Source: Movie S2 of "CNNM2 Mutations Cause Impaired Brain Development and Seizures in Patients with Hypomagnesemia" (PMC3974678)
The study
The authors look for CNNM2 mutations in patients, measure magnesium transport in cultured cells, and block translation of the two zebrafish versions of the gene, cnnm2a and cnnm2b, with morpholinos (MO) to test what they do in the brain, in movement and in magnesium balance.

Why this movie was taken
It is a representative recording of one condition in the spontaneous contraction test. Several whole zebrafish embryos (wild-type Tupfel long-fin strain), 25 hours post-fertilization, each injected at the one- to two-cell stage with 2 ng cnnm2a-MO. Companion movies show control-MO embryos and embryos given cnnm2a-MO plus mutant CNNM2 cRNA. Single panel, stereomicroscope with a camera, no fluorescent marker. In the test, complete body contractions were counted per embryo over 30 s, as an indication of motor neuron activity. Frame interval, movie duration and scale are not stated; about half of the frames are repeats.

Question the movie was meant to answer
Do these embryos make spontaneous body contractions, and how often does each one contract?

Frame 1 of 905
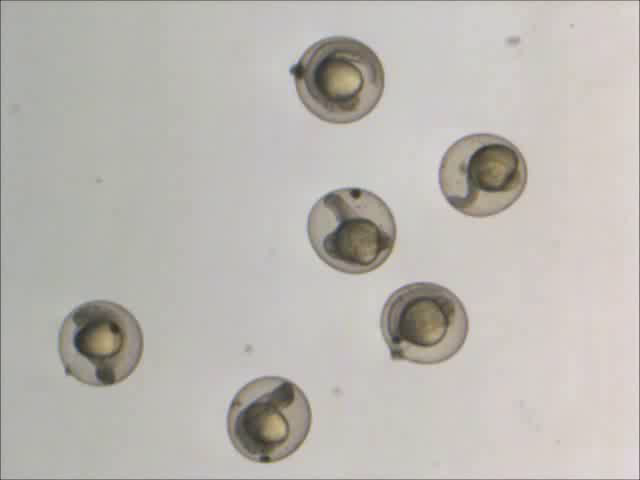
Six zebrafish embryos, each still inside its chorion, carry a young motor circuit wrapped around a large yolk. At about a day of development, work in other zebrafish shows that coiling begins in the spinal cord without needing the brain: pacemaker-like interneurons, coupled to motor neurons by gap junctions, depolarise periodically. The motor neurons then release acetylcholine onto the muscle of one flank, and the trunk and tail bend to that side. The rhythm normally peaks at around 19 hours and is already declining by 25 hours, so only occasional coils would be expected even in healthy embryos.

Here the morpholino should reduce translation of cnnm2a, a gene linked to magnesium handling. Magnesium influences membrane excitability, transmitter release and NMDA receptors, so its loss could plausibly alter the rhythm, though slowed development or general toxicity could as well. Counting whole-body contractions reads the output of neurons and muscle together.

All six embryos have formed a body axis on an intact-looking yolk. In some the trunk curls around the yolk, while in others the tail projects into the fluid-filled space; these differences partly reflect viewing angle. A bent posture in a confined embryo does not show contraction, so this frame gives only the resting reference.

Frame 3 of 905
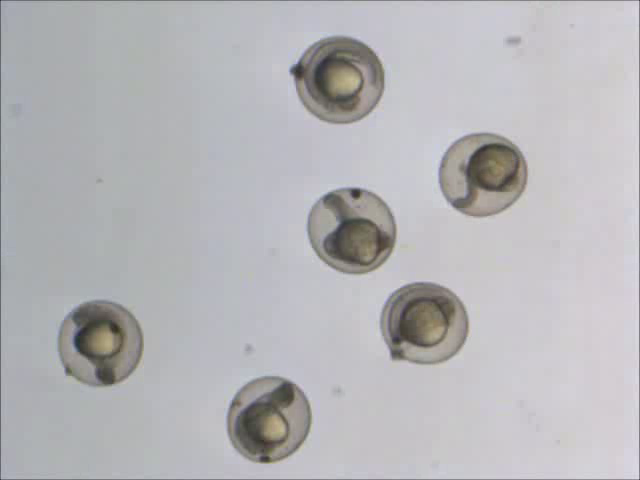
One embryo, the one at the far side of the group from the isolated embryo, is in the middle of a slow trunk movement. The hook at the end of its tail is opening: the bent end section shortens and its tip slides a little along the chorion, while the yolk begins to shift with it. The other five embryos hold their posture, so the dish was not simply jolted. That fits coiling being generated separately within each spinal cord.

An opening hook looks more like the end of a bend than its start, so the motor neuron burst on one flank has probably ended and the muscle there is lengthening; early shortening of the opposite flank could look the same. The displacement is small and video compression blurs its edges, so I would not count it as a complete body contraction yet. Five still embryos over so short an interval say nothing about the effect of the cnnm2a morpholino, because even healthy embryos rest between coils at this age.

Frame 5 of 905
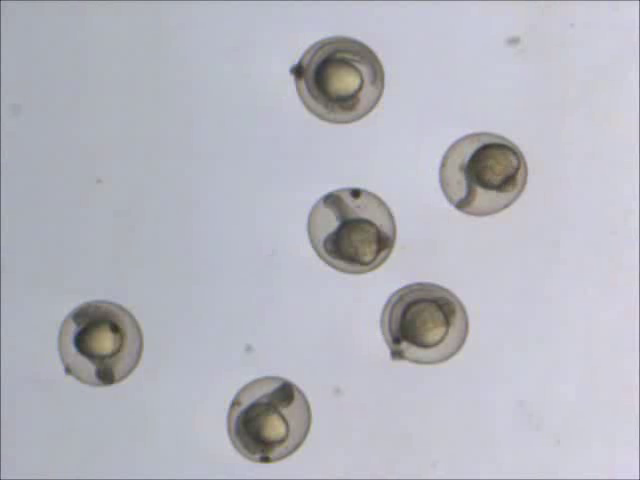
The same embryo, at the far side of the group, is still moving, and its trunk now seems to be easing out of a bend. Its tail loses some of the hook at the tip and runs more directly toward the chorion, while the head end and the edge of the body along the yolk shift too. Movement at both ends makes an active trunk contraction more likely than drift of the tail alone, although sharper compression detail along the yolk exaggerates the change.

If this is relaxation, the motor neuron burst has probably ended and the flank muscle is lengthening, helped by the elastic notochord; a weak bend toward the opposite side could look the same. I see no full coil, so this remains a small movement rather than a clear whole-body contraction. The other five embryos stay still, so this spinal circuit is active on its own, and the cnnm2a morpholino has probably not silenced motor output entirely in this embryo.

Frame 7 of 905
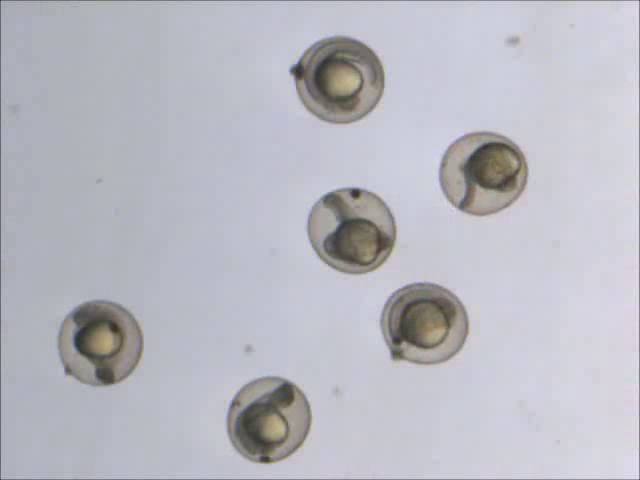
The embryo at the far side of the group is still carrying through the same slow trunk movement, which now looks like one continuous event rather than separate twitches. Its tail straightens further and the tip swings a short way along the chorion toward the head side, while the yolk and head shift very slightly inside a chorion that stays put. The tail also looks slimmer, so the trunk has probably rolled a little about its long axis, as can happen when the muscle of one flank pulls on a body confined in a small space.

Continued relaxation still fits, with the notochord's stiffness unbending the trunk. However, sustained motor neuron drive to the opposite flank would give the same swing, and the start of a larger coil is not excluded. The tail has not wrapped toward the head, so I would still not score a complete contraction. The other five embryos remain at rest.

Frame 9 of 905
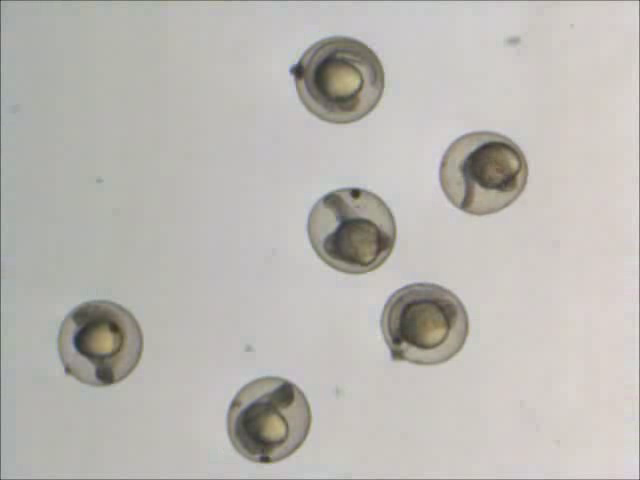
The embryo at the far side of the group is still moving, only a little more slowly than before. Its tail is nearly straight with the tip against the chorion, and the trunk where it leaves the yolk is starting to bow outward, while the head lies slightly lower beside the yolk. The overall shift in image tone here does not explain a change of shape confined to this embryo.

A trunk that unbends and begins to bow the other way is not simply coming to rest. Motor neuron drive to the opposite flank could be taking over as the first flank relaxes; elastic unbending by the notochord, with the chorion redirecting the tail, could also produce it. A larger movement is therefore not excluded.

I would still record a partial movement, not a complete body contraction. Among the other five, the neighbour curled around its yolk shows a very slight slow shift of the yolk, about 2% of a chorion diameter since the start, too little to call a contraction. The rest keep their postures, which cannot yet separate normal rest between coils from reduced activity caused by the cnnm2a morpholino.

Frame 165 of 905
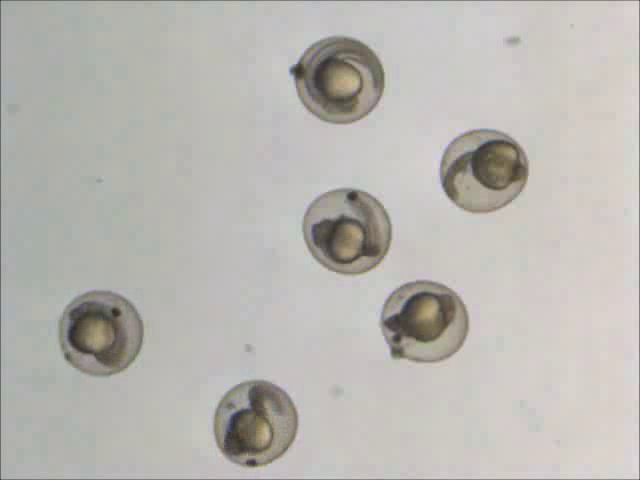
The spinal motor circuits of these embryos are clearly working: five of the six have coiled since the last look. The far-side embryo ended its slow movement with the tail arched the opposite way. The central embryo contracted twice, near frames 41–53 and 121–143. The isolated embryo made at least two strong bends, from about frames 61 and 131, while its chorion travelled about 0.3 of a diameter and then back. The curled neighbour threw its tail out from around the yolk at 131–143.

The embryo nearest the isolated one is moving now. It folded its tail down beside the yolk near frame 143, held it briefly, and about 20 frames after the first bend began swings it up and away while the yolk shifts the other way. Head, yolk and tail all take part, so this is a complete contraction, now in its second phase: recoil, or a burst to the opposite flank. The isolated embryo is still settling from its own bend.

The early stillness was therefore mostly rest between coils, not silenced output. Only the embryo at the other end of the group, tightly wrapped around its yolk, has stayed motionless. The cnnm2a morpholino has not abolished contraction, but whether it changes the rate needs the control embryos.

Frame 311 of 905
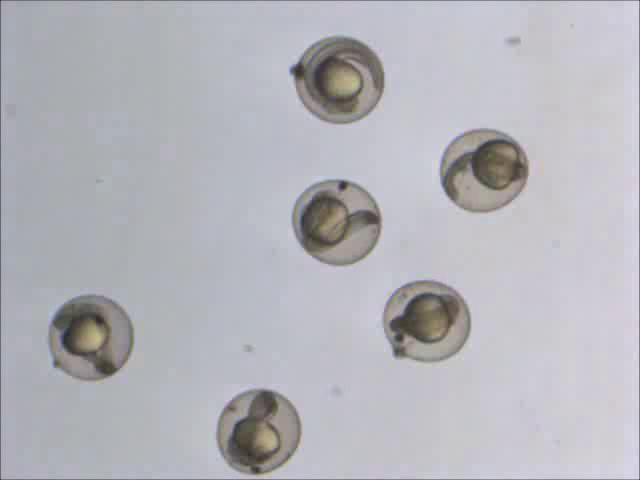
Spinal output is sparser in this stretch, and only the central embryo starts a new contraction. Near frames 233–275 its whole body turns, carrying the yolk round and leaving the tail projecting on the other side. The isolated embryo and its nearest neighbour also lie in new postures, but these are the ends of the bends already under way: the neighbour's tail swings across to the other side and settles by about frame 190, and the isolated embryo's tail settles beside its yolk by about 180.

The three chorions have moved by only 0.10–0.15 of a diameter, in different directions, while the other chorions and loose particles stayed put. That argues against general drift and for force generated by each embryo's own muscle, although a chorion may keep rolling after the bend has ended.

The two embryos farthest from the isolated one show no trunk movement at all, so their unchanged posture reflects quiet rather than a coil with full recoil. The remaining one adjusts only slightly. All six are now essentially still, so a rest shared by the whole group is possible under the cnnm2a morpholino, and activity is uneven between embryos.

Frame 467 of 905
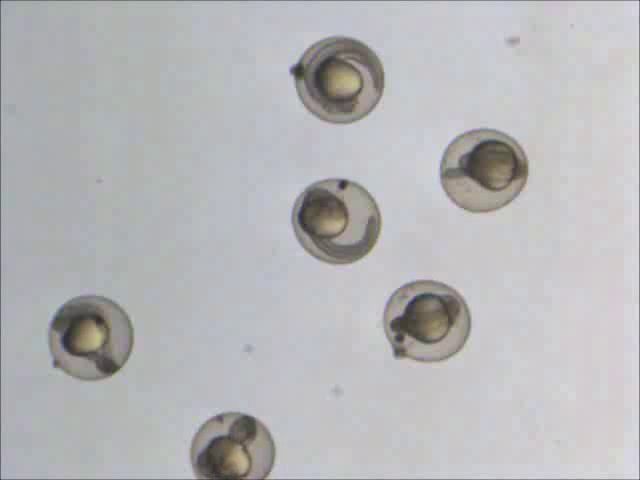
Four embryos have contracted since the last look. The far-side embryo, quiet before, bends strongly near frames 343–379 and ends with its trunk turned so that only a slim length of tail shows beside the yolk. The central embryo draws its tail in against the yolk and then swings it into a wide arc along the chorion at 379–413. The isolated embryo also tucks its tail at about 375 and lets it out again by 403, so its nearly unchanged posture hides a brief, modest bend with almost full recoil.

The isolated embryo's nearest neighbour makes a two-step contraction near 345–375: the tail folds to one side, then crosses to the other, past the position where it finally rests. That favours bends on both flanks. Its chorion moves about 0.4 of a diameter while nearby particles stay put, but more than half of this is a smooth glide after frame 403, with the body's posture nearly held. Rolling set off by the contraction, rather than repeated strong coils, probably explains it.

The wrapped embryo and the curled neighbour stay quiet. Quiet periods shift between embryos, so intermittent bursting under the cnnm2a morpholino fits better than silenced individuals. All six now rest apart from the gliding chorion.

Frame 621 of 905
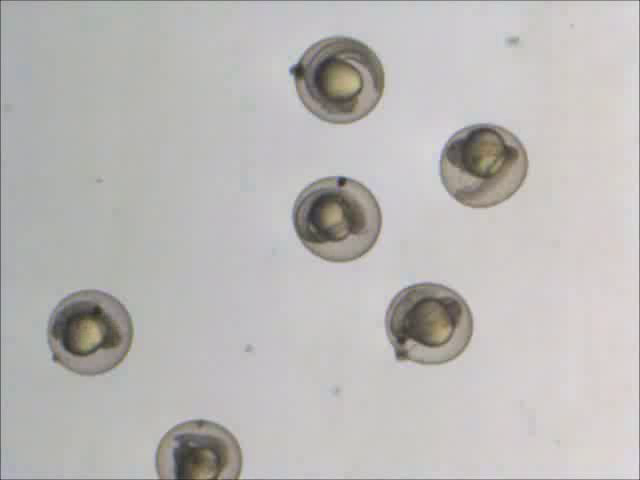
Spinal motor output has been busy: five of the six embryos have contracted. The central embryo draws its tail from a wide arc into a compact curl around the yolk in two steps near frames 485–541. The far-side embryo rolls at 521–555, so that its tail now sweeps below the yolk. The isolated embryo contracts twice: near 491–521 it swings the tail out along the chorion, and at about 605–615 it tucks the tail back beside the yolk, finishing just before this frame. The curled neighbour, its tail thrown out since early in the movie, wraps the trunk round the yolk again near 541–555.

The isolated embryo's nearest neighbour contracts once, in several steps, near 559–611, turning its tail across the yolk. Its chorion has moved by roughly 0.4 of a diameter while nearby particles stayed put, but about 0.24 of that came before this contraction, as a smooth glide without a visible bend. The travel therefore does not measure how often the muscle fired.

Only the tightly wrapped embryo at the other end of the group has been inactive; no bend with full recoil is hidden here. Intermittent bursting thus persists under the cnnm2a morpholino, with wide differences between embryos.

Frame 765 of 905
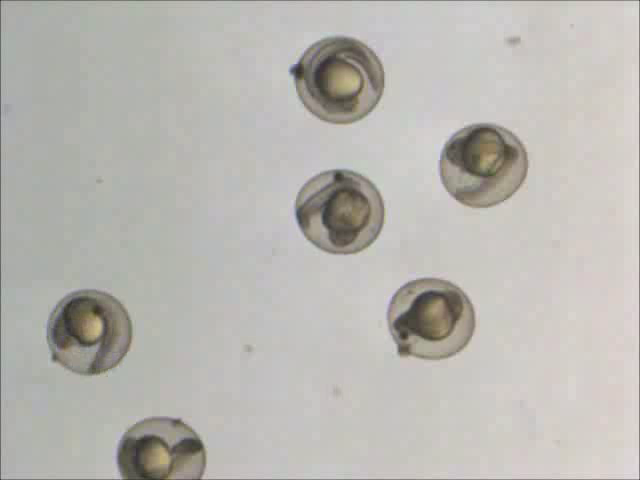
The tightly wrapped embryo at the other end of the group has finally contracted. Near frame 711 its trunk pulls quickly off the chorion and folds the tail over the yolk within a few frames; the bend is held briefly, and the tail uncurls by about 745, almost to where it began. Its spinal circuit, muscle and elastic recoil therefore all work, and its unchanged posture now hides a complete contraction.

Four others were active too. The isolated embryo's nearest neighbour swings its tail to the opposite side near 623–665; its chorion moves roughly 0.45 of a diameter, about half of it as a glide after the bend. The central embryo bends twice, near 665 and again around 693–727, unwrapping its tail from the yolk, and the curled neighbour extends its tail at 663–679. The far-side embryo is quiet.

The isolated embryo is moving now. After more than 100 frames of rest it started at about 757: its tail swings down from a folded position and toward the head while yolk and head turn with it. A closing bend that starts from rest points to a new motor neuron burst rather than recoil. All six embryos have now contracted under the cnnm2a morpholino, though at very different rates.

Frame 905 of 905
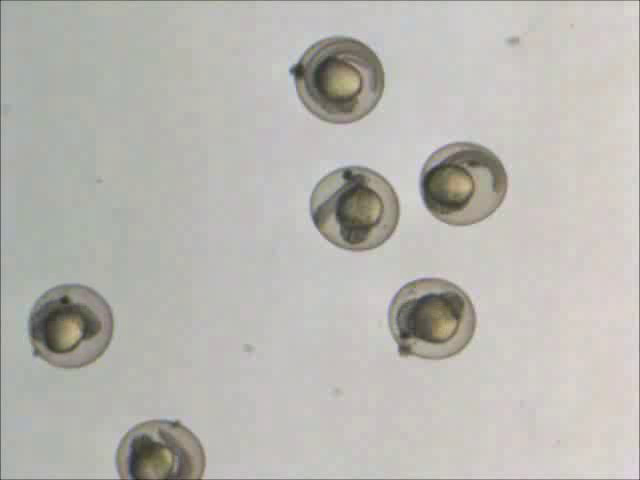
Spinal motor output persists to the end. The far-side embryo, quiet last time, contracts in several steps at about frames 797–829, so its tail goes from sweeping below the yolk to arching over the opposite side. Its chorion has moved about 0.3 of a diameter, but mostly afterwards as a smooth glide, so rolling probably follows the bend. The isolated embryo completes the bend it had begun by about 793 and makes another near 891–903, tucking its tail beside the yolk. Its nearest neighbour turns head, yolk and tail near 873–885 while its chorion hardly moves.

The central embryo's chorion drifts toward the far-side one without a trunk bend. The drift was under way before that neighbour contracted, so a push from it did not start the motion; continued rolling after its own earlier bends is likelier.

In the last frames the remaining neighbour draws its trunk in and opens its tail into a loop, the onset of another bend that the recording cuts off. The tightly wrapped embryo makes only a small tail movement near 781–795 and returns. Overall, contraction survives the cnnm2a morpholino as intermittent, uneven bursts; whether it is slowed or quickened needs counts against controls.

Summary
By about a day of development, the zebrafish spinal cord can drive trunk bending without the brain: from other work, pacemaker-like interneurons excite motor neurons, which release acetylcholine onto the muscle of one flank. All six cnnm2a-morpholino embryos retained that output. The far-side embryo is moving as the movie opens, and by frame 165 five embryos have coiled. Bursts then recur in all five, with a quieter stretch at about frames 190–340 in which only the central embryo contracts. The tightly wrapped embryo is motionless until frame 711, when it bends quickly and uncurls by 745.

Bursts in different embryos overlap no more than chance would give, so each cord seems to keep its own schedule. Several chorions keep gliding after a bend has ended, most clearly that of the isolated embryo's nearest neighbour. Chorion travel therefore does not count contractions.

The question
Yes, every embryo contracts spontaneously. Counting separate bursts of trunk movement over the 905 frames gives about seven in the isolated embryo, six in the central one, five in the nearest neighbour, four each in the far-side embryo and the remaining neighbour (counting one already under way at the start and one cut off at the end), and one in the wrapped embryo. That is about 27 in six embryos, or 4–5 each; some bursts contain two bends, so the number depends on how a contraction is defined. If playback is 30 frames per second the movie lasts about 30 s, matching the test, but that is a guess.

A like count in the companion control-MO movie, of similar length, gives roughly one clear burst per embryo in 13 embryos, and some show none. In these recordings the cnnm2a embryos thus contract more often. The companion embryos given mutant CNNM2 cRNA are at least as active. One dish per condition cannot exclude batch, age or toxicity effects, and nothing here reports magnesium or identifies the cells responsible.

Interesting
First, the nearest neighbour's first two bursts have two steps: the tail folds to one side, and 16–20 frames after onset it crosses to the other, past its final resting position. This looks like a double coil, one bend on each flank, which appears at around 24 hours in normal embryos (PMC8492062). I am fairly sure of the two steps and moderately sure that the second is active rather than recoil. High-speed imaging of dechorionated embryos with motor neuron calcium imaging would test it.

Second, chorions glide smoothly between bends: the nearest neighbour's moved 0.25 of a diameter over frames 403–467 with posture nearly held, while loose particles stayed put. A contraction may shift the heavy yolk and leave the chorion rolling. I am sure of the glide, not its cause. Tracking paralysed embryos, empty chorions and suspended beads would test it.

Third, the wrapped embryo contracts once, then makes only a small tail movement near 781–795, while others contract four to seven times. It may carry a different effective morpholino dose, differ in stage, or simply have a slower pacemaker. Its bend and recoil are quick, so weak muscle is less likely. Longer recordings, staging and motor neuron recordings would separate these.

